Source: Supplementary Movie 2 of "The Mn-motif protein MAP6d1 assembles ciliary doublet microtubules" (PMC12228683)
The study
The authors use purified proteins, electron microscopy and cultured mouse neurons to study how MAP6d1, a brain-specific microtubule-associated protein, acts on microtubules. This movie is a cell-free assay; there are no cells in it.

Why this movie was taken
To watch free tubulin in the presence of ready-made microtubules, with or without MAP6d1. Microtubule seeds stabilised with GMPCPP (a slowly hydrolysed GTP analogue) and labelled with ATTO-565 are magenta; free tubulin from bovine brain (325 nM, 15% fluorescently labelled, with 50 µM GMPCPP) is cyan. Seeds are in glass flow chambers at 35 °C and imaged by TIRF microscopy, which shows only fluorescence close to the glass. Three panels, left to right: Control (no MAP6d1), 100 nM MAP6d1, and 100 nM delta2-35 (MAP6d1 lacking N-terminal residues 2-35). The printed clock runs from 00:00 to 30:00 min. Scale bar 2 µm. Any asterisks were added by the authors.

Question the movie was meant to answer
Where, if anywhere, does cyan tubulin signal appear relative to the magenta seeds over time, and does this differ between the three conditions?

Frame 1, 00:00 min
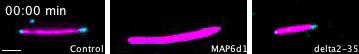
Microtubules are hollow tubes of αβ-tubulin that normally lengthen when GTP-tubulin adds to their ends, the plus end usually faster, while the finished wall exchanges few subunits. Here the seeds serve as templates, and GMPCPP, because it is hydrolysed so slowly, keeps both seed and new lattice from undergoing catastrophe. Free tubulin at 325 nM is scarce, so extension from existing ends should be favoured over spontaneous nucleation. The experiment asks whether MAP6d1 changes where tubulin is captured, at tips or along the shaft, and whether residues 2-35 are needed. Its relative MAP6 can lie inside the microtubule lumen (PMC8131560), so effects on the wall are plausible, but this frame cannot test them.

At clock zero, the control seed already carries free tubulin at both ends, more at one, and so does the delta2-35 seed, its second end only faintly. These are probably short extensions begun before recording, the larger caps perhaps marking plus ends. The MAP6d1 seed shows no clear tubulin at its tips or along its shaft. This seed looks thicker and brighter, so it could be a bundle, or its strong seed signal could hide faint tubulin; one seed per condition does not yet establish a difference.

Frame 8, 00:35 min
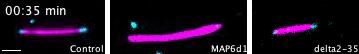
Tubulin addition remains confined mainly to seed ends where it can be seen, and it is too slow to lengthen them measurably in 35 seconds. The control keeps its two tip caps at about the same size. At roughly a third of a micromolar tubulin, GMPCPP growth would be expected to add only tens of nanometres in this time, below optical resolution, so unchanged caps do not mean growth has stopped. The fainter end of the delta2-35 seed gains tubulin while its brighter end changes little, which suggests that both of its ends can template growth. A very faint mark also sits on its shaft, so weak shaft binding may not need residues 2-35.

With MAP6d1, the shaft still shows no clear tubulin, and a slight paling at one tip is too weak to call. A bright tubulin particle appears abruptly beside the seed, without touching it, and another sits farther away. Such sudden arrival fits a preformed oligomer or aggregate entering the TIRF layer better than gradual assembly there. Whether MAP6d1 promotes such clusters is open, since the control also has an off-seed particle.

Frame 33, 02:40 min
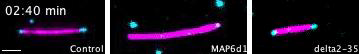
Tubulin is now being held on the MAP6d1 seed itself. The paling at one tip, too weak to call earlier, has strengthened into a steady spot of free tubulin overlapping the seed end, while the opposite end stays bare. A second, fainter spot appears on the shaft between about 01:30 and 02:00 and keeps its place through 02:40. Another mark, nearer mid-shaft at 02:40, is no stronger than its surroundings and cannot be trusted. A spot that stays put suggests bound tubulin rather than tubulin diffusing along the surface. MAP6d1 may be capturing tubulin there, or subunits may be filling a lattice defect; TIRF cannot distinguish wall, outer surface and lumen. Another cluster also arrived abruptly off the seed by 00:55, so a small oligomer landing on the shaft remains possible.

Without residues 2-35, tubulin brightens at both seed ends, mostly by about 01:15, supporting end-templated addition. The faint mark on that shaft stays in place without growing, so a single weak shaft spot does not yet set MAP6d1 apart. The control caps hardly change.

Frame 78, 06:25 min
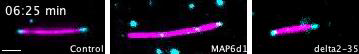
With MAP6d1, the seed now holds tubulin at several separate places along its length. The tip spot strengthens by 03:20 and persists, its outer edge creeping outward by up to 0.2 µm, though brightening alone could add to that; the opposite end stays bare. A new site nearer that bare end appears from about 04:30 and climbs steadily to become the strongest on the shaft by 06:25. Another emerges between the older shaft spot and the tip, clear by 05:50. The older spot stays faint and steady apart from a dip lasting some ten seconds near 04:30. Separate sites that strengthen in place favour preferred positions, perhaps lattice defects or local MAP6d1 accumulations. GMPCPP microtubules do contain small holes in their walls (PMC9788831). More clusters settle off the seed, so some shaft spots may be landed oligomers.

Without residues 2-35, tubulin remains at both ends and as one faint, unchanging shaft mark. A diffuse patch appears abruptly beside one end at about 03:05 and stays offset from the shaft, probably a loosely held aggregate rather than wall incorporation. One control cap extends by about 0.1 µm.

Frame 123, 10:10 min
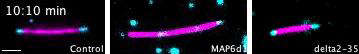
With MAP6d1, tubulin keeps accumulating at an established shaft site instead of spreading evenly along the seed. The site nearer the bare end brightens and broadens throughout the interval, from a spot about 0.5 µm wide to a patch about 0.9 µm wide. This steady gain is harder to explain by one oligomer landing and fits repeated capture, perhaps at a lattice defect or where MAP6d1 has gathered. Some broadening may only be a brighter spot crossing the display threshold, and wall, outer surface and lumen remain indistinguishable. The site nearer the labelled tip brightens until about 08:20, then slips back slightly, while the faint older spot between them gains nothing, so retention differs between sites. The tip now advances about 0.15 µm. A particle just beyond the opposite end also brightens gradually while separated from it by about 0.5 µm, so gradual gain is not by itself proof of lattice capture. A large cluster also arrives abruptly off the seed at 07:55, probably preassembled.

The control and delta2-35 seeds keep tubulin at both ends, and one end of each lengthens by about 0.1 µm. No control shaft site appears; delta2-35's faint shaft mark and offset patch persist without growing.

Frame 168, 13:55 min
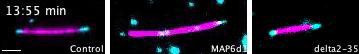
With MAP6d1, tubulin is now both lengthening one seed end and staying on the shaft, so shaft capture does not exclude growth from the tip. From about 10:50 the advancing end shows as a thin tubulin taper past the labelled tip, and by 13:55 it projects roughly 0.3 µm farther than at 10:10, about twice the advance of the previous interval. Slow, continuous extension fits GMPCPP-tubulin adding to protofilament ends better than a particle landing.

The main shaft patch holds its place and resolves into two neighbouring foci about 0.6 µm apart, the second filling in until about 12:00, so the patch widens by some 0.2 µm before its gain slows. Tubulin there is probably retained at adjacent sites, not spreading freely along the lattice. The site nearer the tip persists but fluctuates, and the faint older spot dims. The particle beyond the opposite end becomes steadier, yet the gap remains, so it is still not evidence of growth there.

Both delta2-35 ends lengthen by about 0.2 µm and one control end by just over 0.1 µm. Delta2-35's faint shaft mark has gone by about 14:00, having never grown; the control shaft stays bare.

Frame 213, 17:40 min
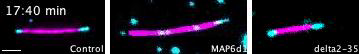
With MAP6d1, the weaker shaft site, which had fluctuated until now, settles into firm tubulin retention. Its signal strengthens from about 15:15, is a distinct spot by 16:15 and holds to 17:40. A gain over about a minute at a fixed place, far slower than the single-frame landings of clusters on the glass, favours repeated capture over one large oligomer, though several small ones could do the same. The bare stretches between sites argue against uniform coating. Local MAP6d1 accumulation or lattice gaps being filled could each explain this. The main patch stays in place as two neighbouring foci and still gains slowly, widening by nearly 0.2 µm, so it is not yet saturated.

The tubulin taper at the same seed's tip advances roughly another 0.3 µm, so end growth and shaft capture continue together. Its faint, ragged extremity may reflect uneven protofilament lengths, but signal this weak cannot show that. The opposite end remains separated from its neighbouring particle.

Without residues 2-35, one tubulin cap lengthens by 0.25-0.3 µm and the other by about 0.15 µm, yet no shaft site is now visible. The control caps hardly change.

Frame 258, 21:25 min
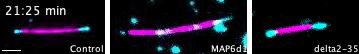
With MAP6d1, a large tubulin cluster lands beside the growing seed end at 19:00 and stays there to 21:25, neither spreading along the shaft nor being pulled onto its axis. Arriving complete within five seconds, it was probably preassembled. MAP6d1 might bridge it to the lattice, or it may simply have stuck to the glass there. The brighter seed tip beneath it is probably overlapping light, so tip brightness no longer measures incorporation.

This sudden, off-axis landing contrasts with the gradual, on-axis gain at the shaft sites, which fits capture piece by piece there, although the particle beyond the opposite end earlier brightened slowly too. The main patch now grows at both edges: from about 19:15 it gains tubulin faster, widens from about 1.3 to 1.5 µm, and its two foci nearly merge. The bare shaft beside it does not brighten, so deposition spreads from the existing site rather than along the whole wall. The taper creeps forward about another 0.3 µm, so the cluster does not block end growth.

Without residues 2-35, the faster cap extends by about 0.4 µm and the other by 0.2 µm, with no shaft sites. Control growth is marginal, and its shaft remains bare.

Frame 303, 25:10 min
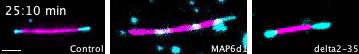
End growth and shaft retention continue side by side with MAP6d1, and the two appear separable. The growing tip's thin tubulin extension advances about another 0.4 µm, past the cluster, which stays where it landed. If this is a single 13-protofilament lattice, the advance of roughly 0.1 µm per minute is about three dimers per second. That is slow, steady addition, as expected at this tubulin concentration. Without residues 2-35, the longer cap extends by a comparable 0.4 µm, yet its shaft remains free of clear tubulin. The missing segment therefore seems unnecessary for tip growth but may be needed to build up tubulin along the wall, though this still rests on one seed per condition.

On the MAP6d1 shaft, the site nearer the growing tip strengthens and broadens to nearly 1 µm by 25:10, so capture there is not saturated. The main patch also gains about 0.2 µm, almost all of it toward the bare end, roughly half as fast as the tip grows. Spread from one edge resembles subunits adding to an exposed lattice edge, or the growing end of a second microtubule lying alongside. The stretches between sites remain bare, so retention is still local. The opposite end shows no growth. Control extension is marginal.

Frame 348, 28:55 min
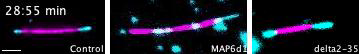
Tubulin clusters now also appear without residues 2-35. Diffuse bodies enter the evanescent field away from the seed at about 26:00 and 27:00, each gone within about 15 seconds, as expected if they drifted past without sticking. A large one appears at 28:55 near, but not touching, the shorter cap. Cluster formation therefore does not strictly need this segment, although clusters on the glass remain more numerous with full-length MAP6d1. That seed's shaft stays bare. The offset patch beside it dims slightly, which bleaching could explain.

With MAP6d1, both shaft sites keep their tubulin, and the bare stretches between them persist. The main patch widens by about another 0.3 µm to some 2 µm, mostly toward the bare end, at a rate close to that of the growing tip; the other site holds near 1 µm. Tubulin retention is therefore still spreading from a fixed place after almost half an hour, though it remains local. The growing tip advances another 0.3 µm or so, the longer delta2-35 cap about 0.2 µm, the shorter one about 0.15 µm and one control cap perhaps 0.1 µm. The clearest difference between these seeds remains shaft retention rather than end growth; the movie cannot show whether that tubulin lies in the wall.

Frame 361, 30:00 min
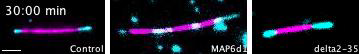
Without residues 2-35, the large tubulin cluster near the shorter cap is gone by 29:00, having been present for no more than a few seconds, so it was a brief visitor to the evanescent field. With full-length MAP6d1, the clusters beside the growing end and elsewhere on the glass stay put. Residues 2-35 may therefore help anchor clusters to the surface or lattice more than help form them, although a few passing clusters are thin evidence, and the offset patch without this segment also stays put.

Otherwise the system is steady. Both MAP6d1 shaft sites keep their tubulin, with bare lattice between them, and seed signal continues beneath both, so no large gap in the seed is visible there. The particle beyond the opposite end never joins the seed. No end lengthens measurably, but at the earlier rate only about 0.1 µm would be expected in 65 seconds, so growth need not have stopped. At 30 minutes, tubulin extends ends in all three conditions but forms lasting shaft deposits only with full-length MAP6d1. Whether it repairs the wall, coats it or sits in the lumen needs electron microscopy, and more seeds.

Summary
GMPCPP seeds act as templates: free tubulin adds to their exposed protofilament ends, and slow GMPCPP hydrolysis prevents catastrophe. Control and delta2-35 seeds carried tubulin at both ends from 00:00, one delta2-35 end only faintly until about 01:15.

The MAP6d1 seed began bare, gained tubulin at one tip by 02:40 and held it at discrete shaft sites by 06:25. The main site appeared at about 04:30 and grew to the end: gain was steady until 12:00, slow until about 19:00, then faster. Its width rose from about 0.5 µm at 06:25 to 0.9 µm at 10:10, 1.3 µm at 17:40 and 2 µm by 30:00, late growth going mostly toward the bare end. A second site became firm by 16:15 and reached about 1 µm. Bare stretches remained; display threshold and seed bleaching may exaggerate the widths.

The MAP6d1 tip crept outward from the first minutes and showed a thin extension from about 10:50, reaching about 2 µm. Over 30 minutes the delta2-35 ends gained roughly 1.1 and 1.7 µm, and the control ends about 0.5 µm each.

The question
Tubulin appears at seed ends in all three conditions, but builds lasting shaft deposits only with full-length MAP6d1. Its shaft is bare at 00:00, has separate sites at 06:25, and has larger patches at 13:55, 25:10 and 30:00. The control shaft shows none. The delta2-35 shaft carries one faint mark that never grows and is gone by about 14:00. Residues 2-35 thus seem needed for growing shaft deposits but not for end growth.

The movie answers where tubulin appears clearly for these seeds, but the difference between conditions only partly. There is one seed per condition, and the MAP6d1 seed, nearly 10 µm long, is brighter, possibly bundled, and offers about twice the shaft of the 4 µm delta2-35 seed; two sites against none could partly be chance. TIRF cannot distinguish wall incorporation from outer-surface or luminal tubulin.

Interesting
1. Shaft tubulin enlarges from fixed places. GMPCPP microtubules contain small holes (PMC9788831), and damaged microtubules take up tubulin even without a MAP (PMC7280784), so defects could seed capture that then spreads, with MAP6d1 promoting it. Seed signal continues beneath both patches, so no large gap is evident; a second microtubule end growing along a bundle could look similar. I am confident of the positions and spreading, not the cause. Test: label MAP6d1, introduce defects deliberately, wash out free tubulin, and examine the sites by cryo-electron tomography.

2. Delta2-35 ends, and the one growing MAP6d1 tip, extended about two to four times farther than control ends. In the paper's dynamic-growth movie, sustained growth is also somewhat faster with either protein (about 1.0-1.2 µm per minute) than in the control (about 0.7-0.9), again for one microtubule each. Regions outside residues 2-35 may promote end growth. Confidence is low, because seeds vary. Test: measure plus- and minus-end rates on many polarity-marked seeds across protein concentrations.

3. Tubulin clusters land within one frame and stay on the glass with full-length MAP6d1, whereas the large delta2-35 bodies passed within seconds. Yet the delta2-35 patch beside its seed stayed from 03:05, and long-lived spots on the glass occur with both proteins in the paper's dynamic-growth movie. A role for residues 2-35 in cluster adhesion is therefore only a guess. Test: count landings and dwell times on differently passivated glass without seeds, and size clusters in solution by mass photometry or light scattering.

